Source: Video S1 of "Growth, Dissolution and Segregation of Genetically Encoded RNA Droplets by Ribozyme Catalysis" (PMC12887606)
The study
The authors make cell-free droplets from four-arm RNA nanostars that are transcribed from a DNA template by T7 RNA polymerase and stick together through kissing loops at the arm ends. Some designs carry a target site for a ribozyme. To film single droplets while exchanging solutions, they print rectangular hydrogel cages, with small side inlets, around chosen droplets by light-patterned photopolymerization.

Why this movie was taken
It is part of testing the caging method. The droplets are DrA-HPRz, the design with a hairpin ribozyme target site. Red is malachite green dye bound to the malachite green aptamer in the RNA (excitation 640 nm), overlaid on greyscale brightfield. It is a single confocal view with one rectangular cage near the middle and other droplets outside it. Frames are 15 min apart, from 0 to 22 h 15 min; the clock is at top left. Scale bar 50 µm. The caption mentions no added ribozyme; the exact solution is not stated.

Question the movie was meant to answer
How do the position, size and number of droplets inside and outside the cage compare over many hours?

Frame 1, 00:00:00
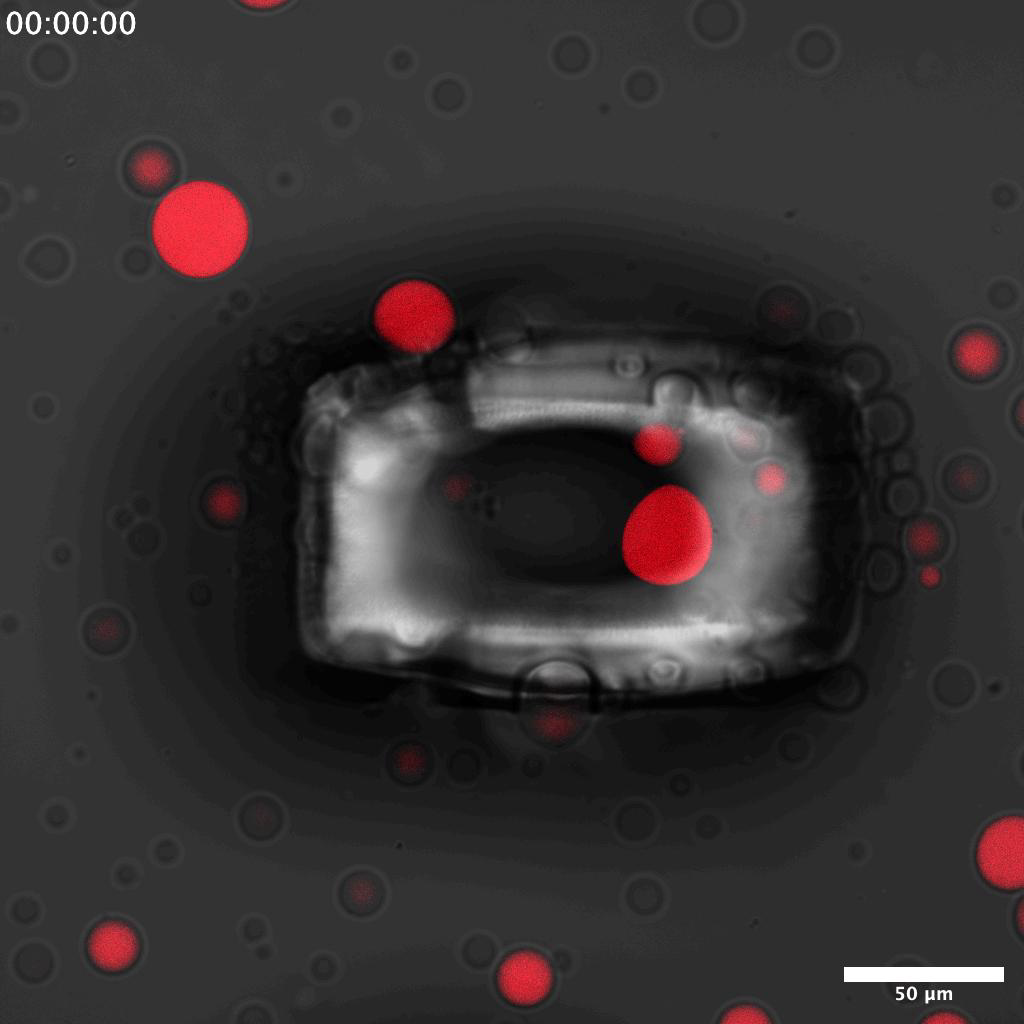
These droplets are condensates of RNA alone, with no membrane. T7 RNA polymerase copies a DNA template into RNA strands that fold into four-armed nanostars, and kissing loops at the arm ends pair reversibly, linking the stars into a dense network that can still rearrange. In related nanostar systems, that rearrangement lets droplets fuse and round up like viscous liquids. Malachite green lights up when its aptamer in the RNA binds it, so its signal reports folded RNA. The DrA-HPRz stars also carry a hairpin ribozyme target site, but no ribozyme is mentioned, so cleavage is not assumed here. The test is whether a porous-walled cage with side inlets holds droplets in place while those outside can drift, meet and merge.

At the start the RNA is already condensed. Bright, smooth-edged droplets up to about 30 µm across sit outside, mostly round, as surface tension would make them. Many fainter or unlit rings are probably smaller droplets lying outside the confocal section, so fluorescence alone would undercount them. The cage holds one large droplet, about 28 by 31 µm, with a few smaller ones near it. Its egg shape suggests contact with the gel, or incomplete relaxation after an earlier deformation or fusion. Other droplets crowd the outer walls, perhaps stuck to or partly embedded in the gel.

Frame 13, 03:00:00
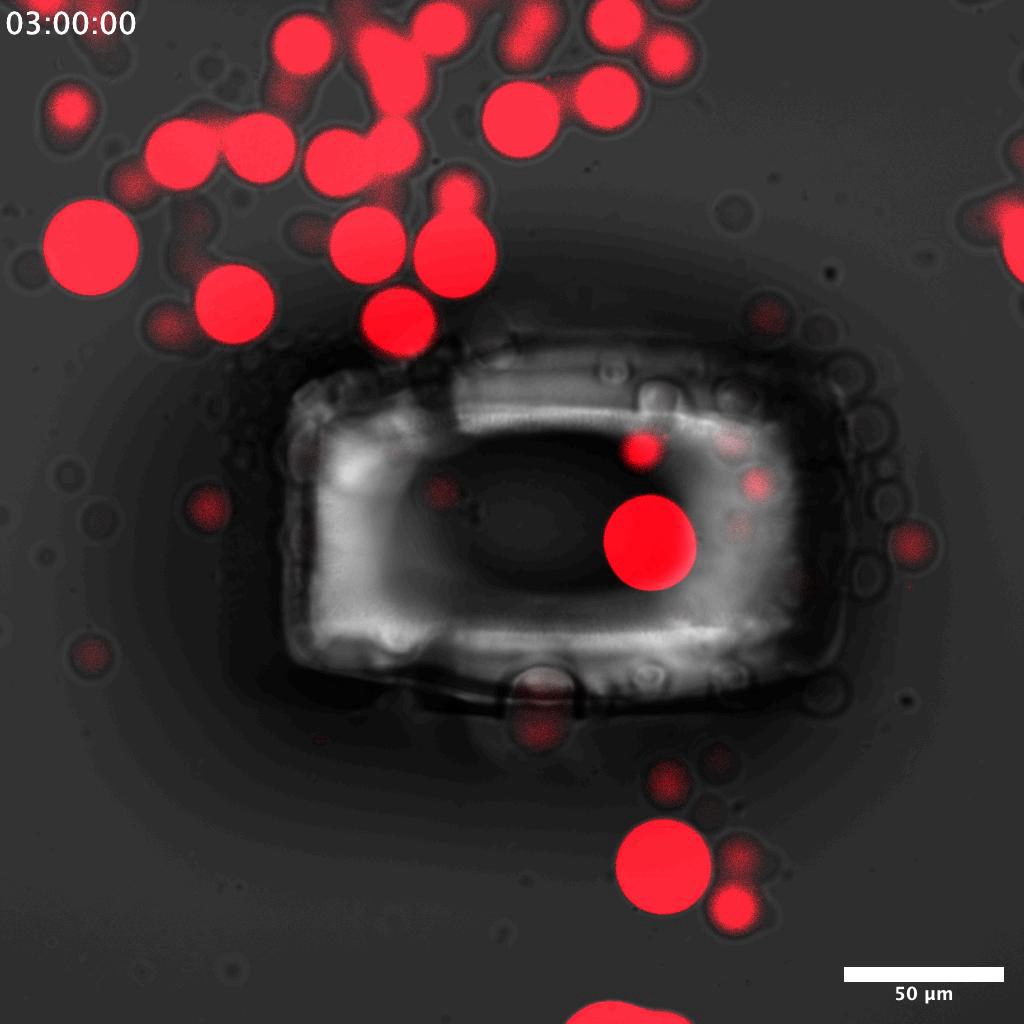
The cage is passing its first test: its large droplet keeps its place relative to the walls, while free RNA droplets outside travel tens of micrometres. They enter the field and pile up above the cage, and the area below it loses most of its small droplets. This transport, probably by slow flow or convection, explains the higher local count better than new condensation, since many arrive full-sized.

The caged droplet relaxes from an egg shape to nearly round, about 29 by 30 µm, without visible fusion. This supports incomplete relaxation in the earlier note, with kissing loops re-pairing as surface tension rounds the network. Outside, coalescence has begun: a three-lobed body about 58 µm wide passes below the cage from 01:30, and the neck between its lobes shallows as it drifts out of view. Clustered droplets above also develop necks, though some may only overlap in depth. Wall-associated droplets stay put, consistent with sticking to the gel.

Malachite green signal rises inside and outside within the first 15 min, to near the display limit in the large droplets, perhaps as dye equilibrates with the aptamers. The small wall droplets then fade by 03:00, so a focus change is also possible.

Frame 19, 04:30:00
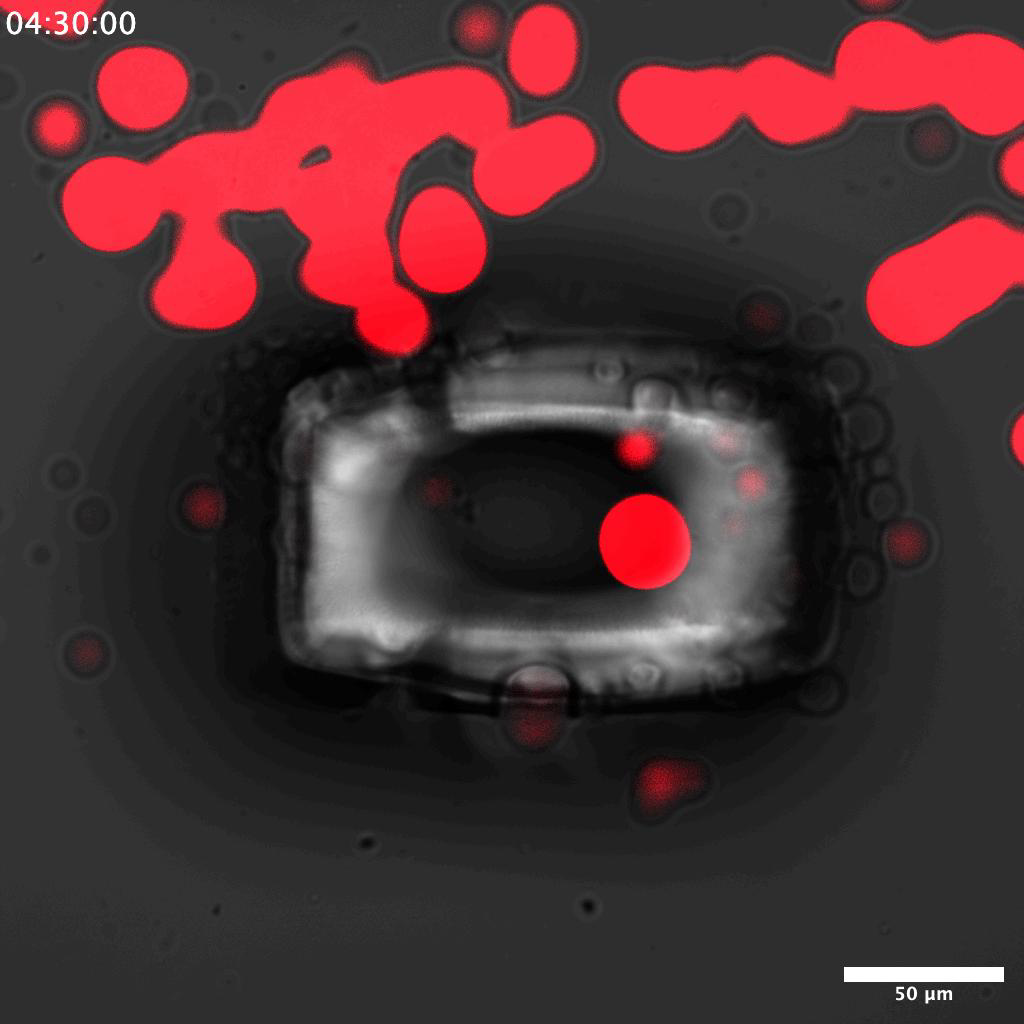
Outside the cage, the RNA droplets are now coalescing widely, so most of the necks noted earlier were real fusion, not overlap in depth. Two droplets above the cage, about 25 and 20 µm wide, touch by 03:15, and their neck fills in over roughly an hour until only a shallow waist remains. Their neighbours link into one branched body, which encloses a small pocket of solution that then shrinks. Surface tension probably drives this, and the slow pace suggests a very viscous network in which kissing loops must break and re-pair for RNA to flow; one related kissing-loop design relaxed over about three hours at 40 °C [PMC11289419].

Contacts form faster than shapes relax, giving chains instead of spheres. Transport keeps supplying partners: fused chains enter beyond the cage's upper right, while the large droplet below drifts away. The branched body now joins the still-waisted pair and a droplet held at the cage's corner, which probably anchors it.

The caged droplet meets no partner and stays in place, nearly round at about 29 µm.

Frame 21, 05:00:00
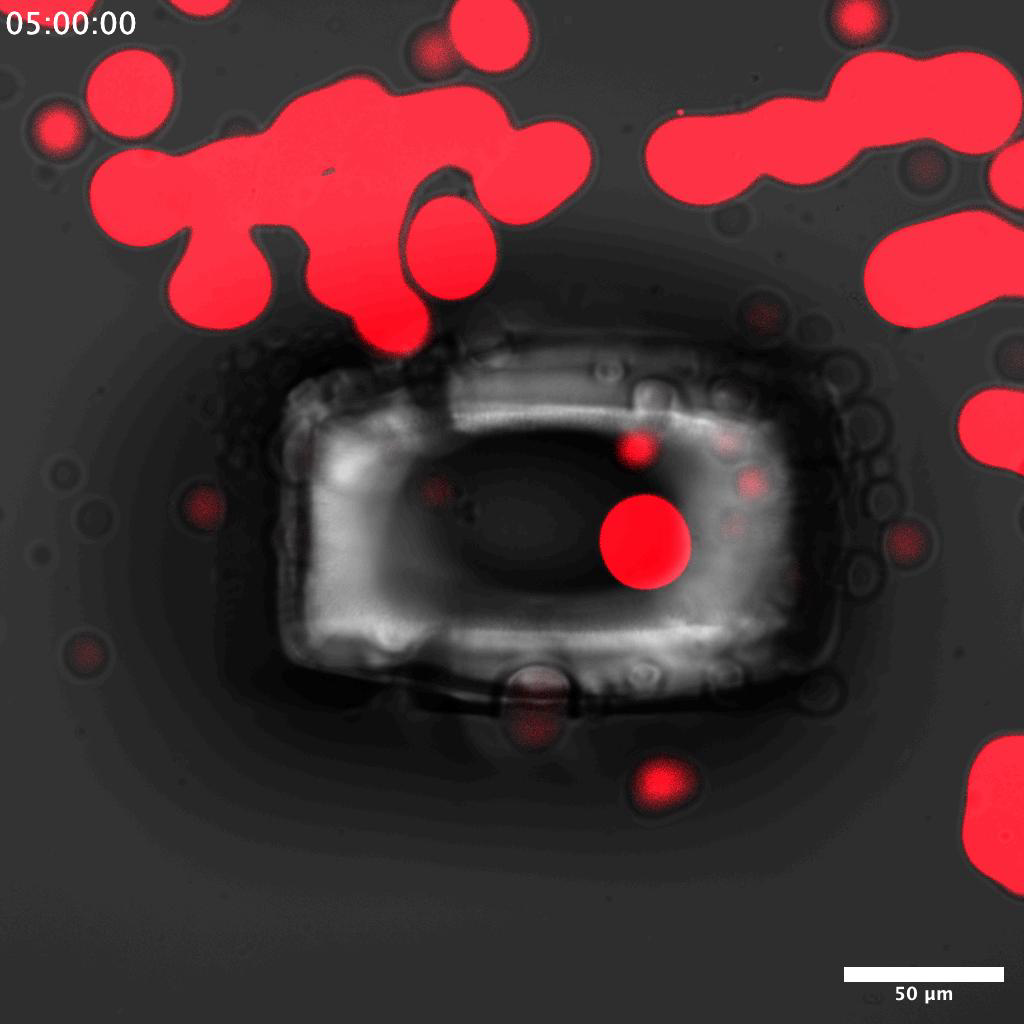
Surface tension is now reshaping the merged RNA faster than new contacts form. In the branched body, the enclosed pocket shrinks from roughly 10 to 4 µm long and the necks broaden. The far lobe is drawn inward by about 8 µm, while the end at the cage corner stays fixed, supporting the anchoring idea. Probably kissing loops break and re-pair as RNA flows into the concave necks, reducing surface area. The chain beyond the cage's upper right also smooths, and a small two-lobed droplet below the cage becomes a compact oval, suggesting that smaller pairs fuse too.

Contact does not guarantee fusion: the droplet nestled in the branched body's bay rounds up but stays separate across a thin gap, perhaps because the solution film drains slowly or they meet only partly in depth.

Transport continues, bringing another large body in at the lower right. The caged droplet is unchanged in position, at about 29 µm, as are its small neighbours.

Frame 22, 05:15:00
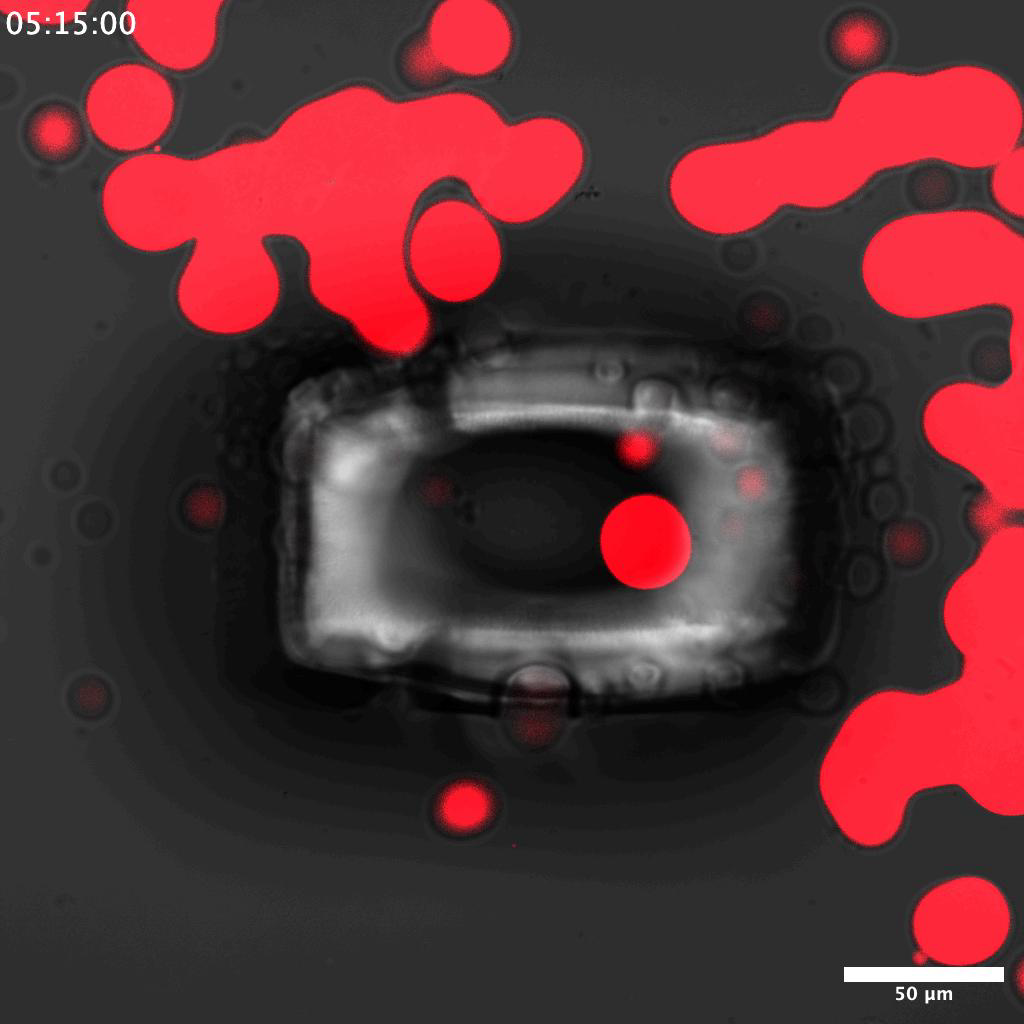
Drift outside the cage is now delivering whole fused networks rather than single droplets. A lobed RNA mass pushes in from the right, its nearest edge about 45 µm further into view than that of the body seen there before. Its necks are already smooth and broad, so much of its coalescence probably happened out of view. Just above it, two bodies that looked separate are now joined at the field's edge. A blurred bridge hints that the mass is meeting them too, though it lies out of focus.

The small oval droplet below the cage, if it is the same one, moves about 60 µm in the same direction as the incoming mass, which favours flow. The chain at the upper right does not follow: its free end retreats about 8 µm, probably through contraction and local drift.

In the anchored branched body, the solution pocket has essentially closed, and both far lobes draw in by a few micrometres. The droplet in its bay remains unfused. The caged droplet keeps its place and size.

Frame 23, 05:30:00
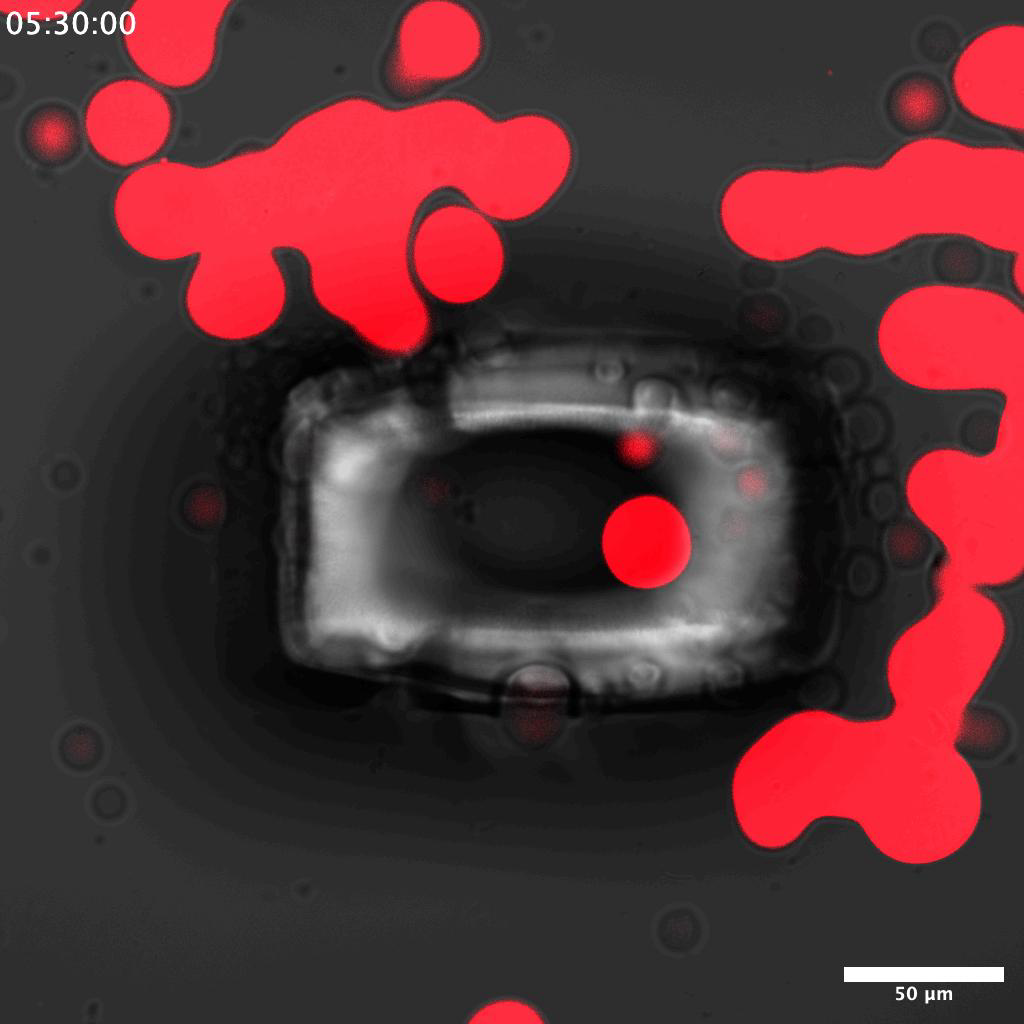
Flow now seems to turn the free RNA clockwise past the cage rather than push it one way. The upper chain's free end moves about 16 µm further right, with an unattached droplet above it going right and down too. The bodies beside the cage descend about 20 µm, while the mass below moves about 27 µm left. Because separate droplets share the motion, I now credit the chain's earlier retreat mainly to drift rather than contraction. A linked network pivoting as one could contribute.

The blurred bridge suspected earlier now appears as a continuous neck about 14 µm wide, so the two networks have probably fused, though its edge stays slightly out of focus. Their many lobes show that kissing-loop rearrangement still lags behind transport and contact.

The branched body contracts by a few micrometres at both ends, still pinned at the cage corner, and its bay droplet remains unfused. The caged droplets stay in place to within about 1 µm, so the walls shelter them from this flow. The large one's section loses about 4% of its area while its neighbours and the droplets on the outer wall all dim in the same step, which points to a small focus shift rather than RNA loss.

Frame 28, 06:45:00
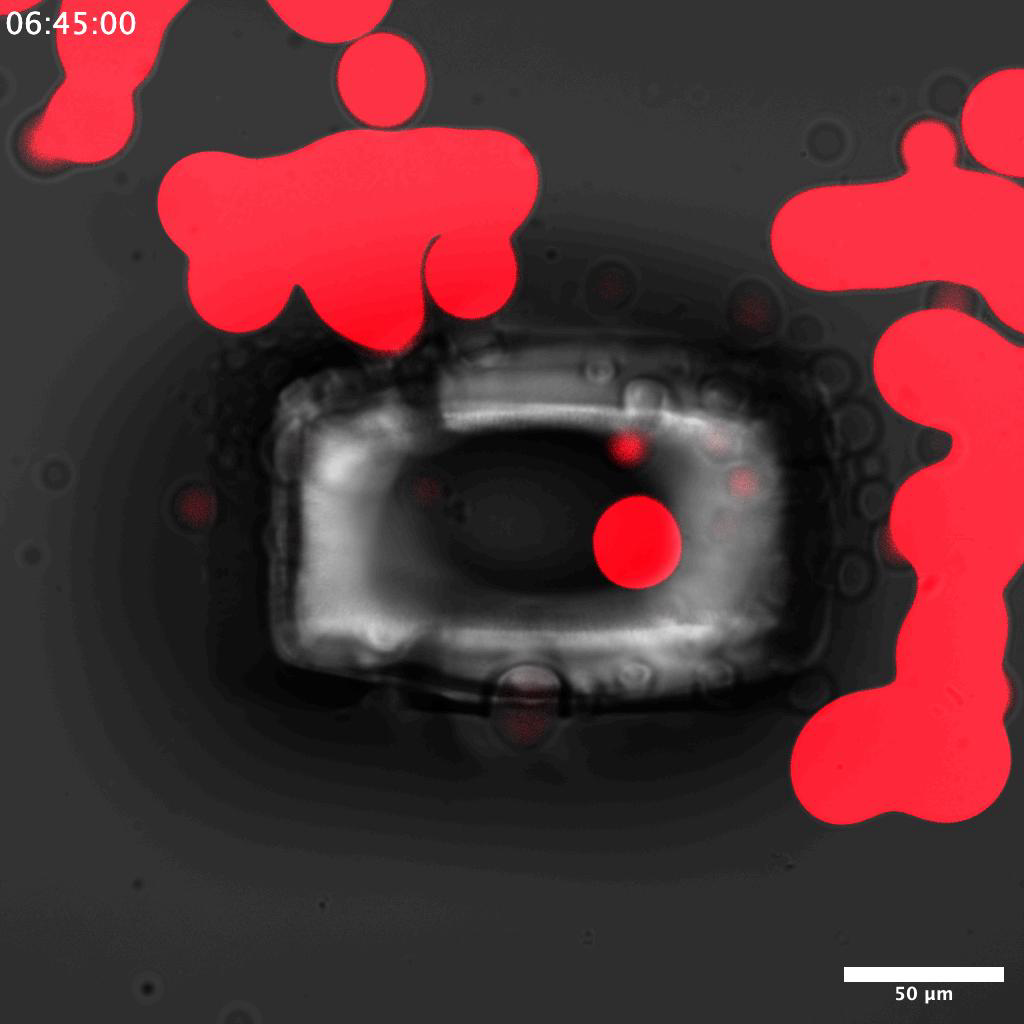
Fusion and shape relaxation now dominate outside the cage, as transport slows. The bay droplet, separate until 05:30, meets the adjoining lobe of the branched body by about 06:00. The join broadens, leaving a thin crescent of solution on the other side, so its earlier resistance was delay, probably slow film drainage. The branched body shortens from about 143 to 119 µm, as expected if kissing-loop exchange lets RNA flow.

On the right, the 14 µm neck widens to roughly 28 µm, confirming fusion. The network's lower end rises by about 10 µm and the lobe above the neck descends by a similar amount, while the neck itself holds its level. I therefore now favour contraction over the clockwise flow inferred earlier, which did not persist, though drift may contribute. A droplet about 17 µm wide attaches to the upper chain by 06:30, and another joins the upper-left cluster. The droplet above the branched body drifts against it without visibly fusing.

The caged droplet remains about 28–29 µm and keeps its place relative to the walls; both shift together by about 3 µm, consistent with stage drift.

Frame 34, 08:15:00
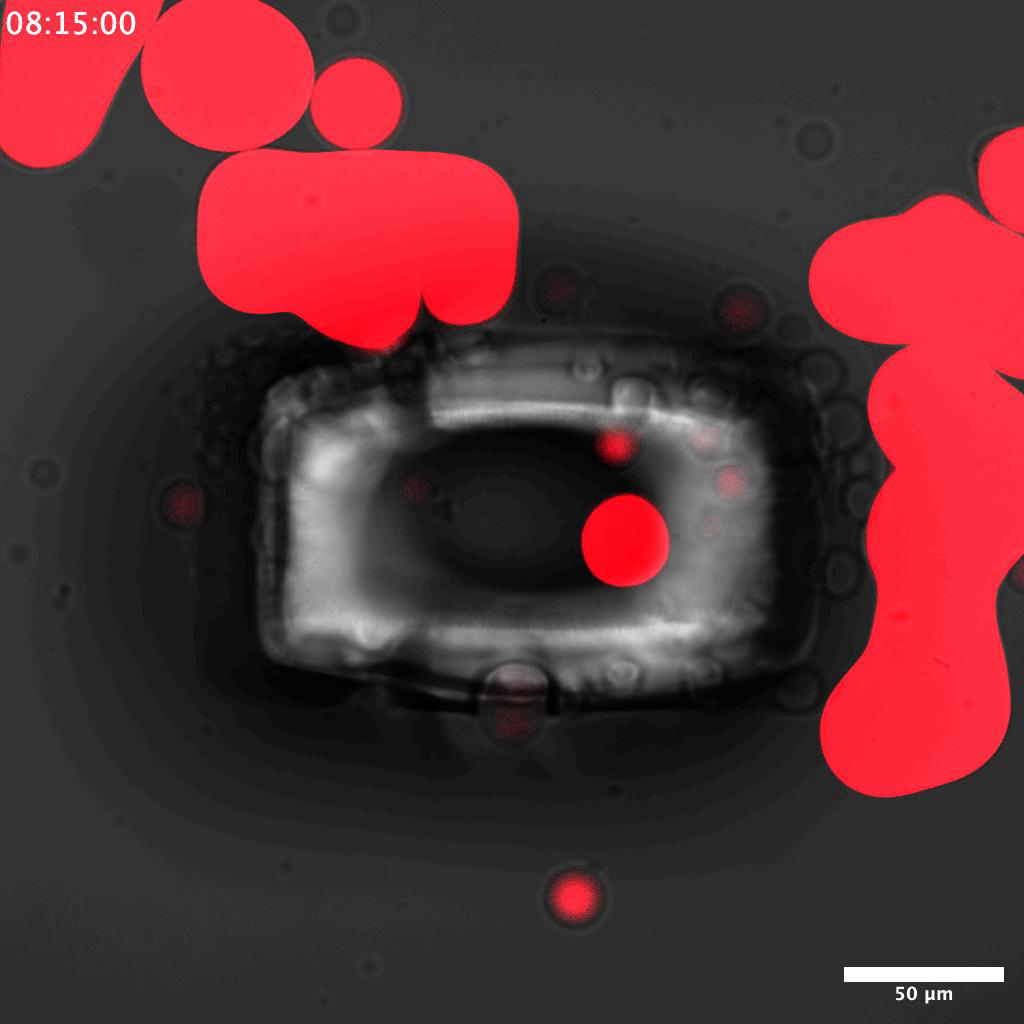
Coalescence outside the cage continues mainly by shape relaxation. The branched body draws in from about 119 to 100 µm and its lobes flatten into a smooth block, while its tip stays pinned at the cage corner. The crescent beside the former bay droplet shortens to a notch, as expected if surface tension pulls RNA into concave regions.

On the right, the upper chain and the network below it close their gap by 07:15. Blurred RNA lay in that gap at 06:45, so they may already have touched out of plane. The join broadens, leaving a narrow slit of solution. The 17 µm droplet on the chain sinks to a low bump, and the network's two-lobed foot rounds into one, probably because small features need less RNA to flow.

A droplet about 50 µm wide drifts in above and abuts the branched body; neither it nor the smaller droplet beside it visibly fuses. Another drifts in below the cage. The caged droplet remains 27–29 µm and fixed relative to the walls.

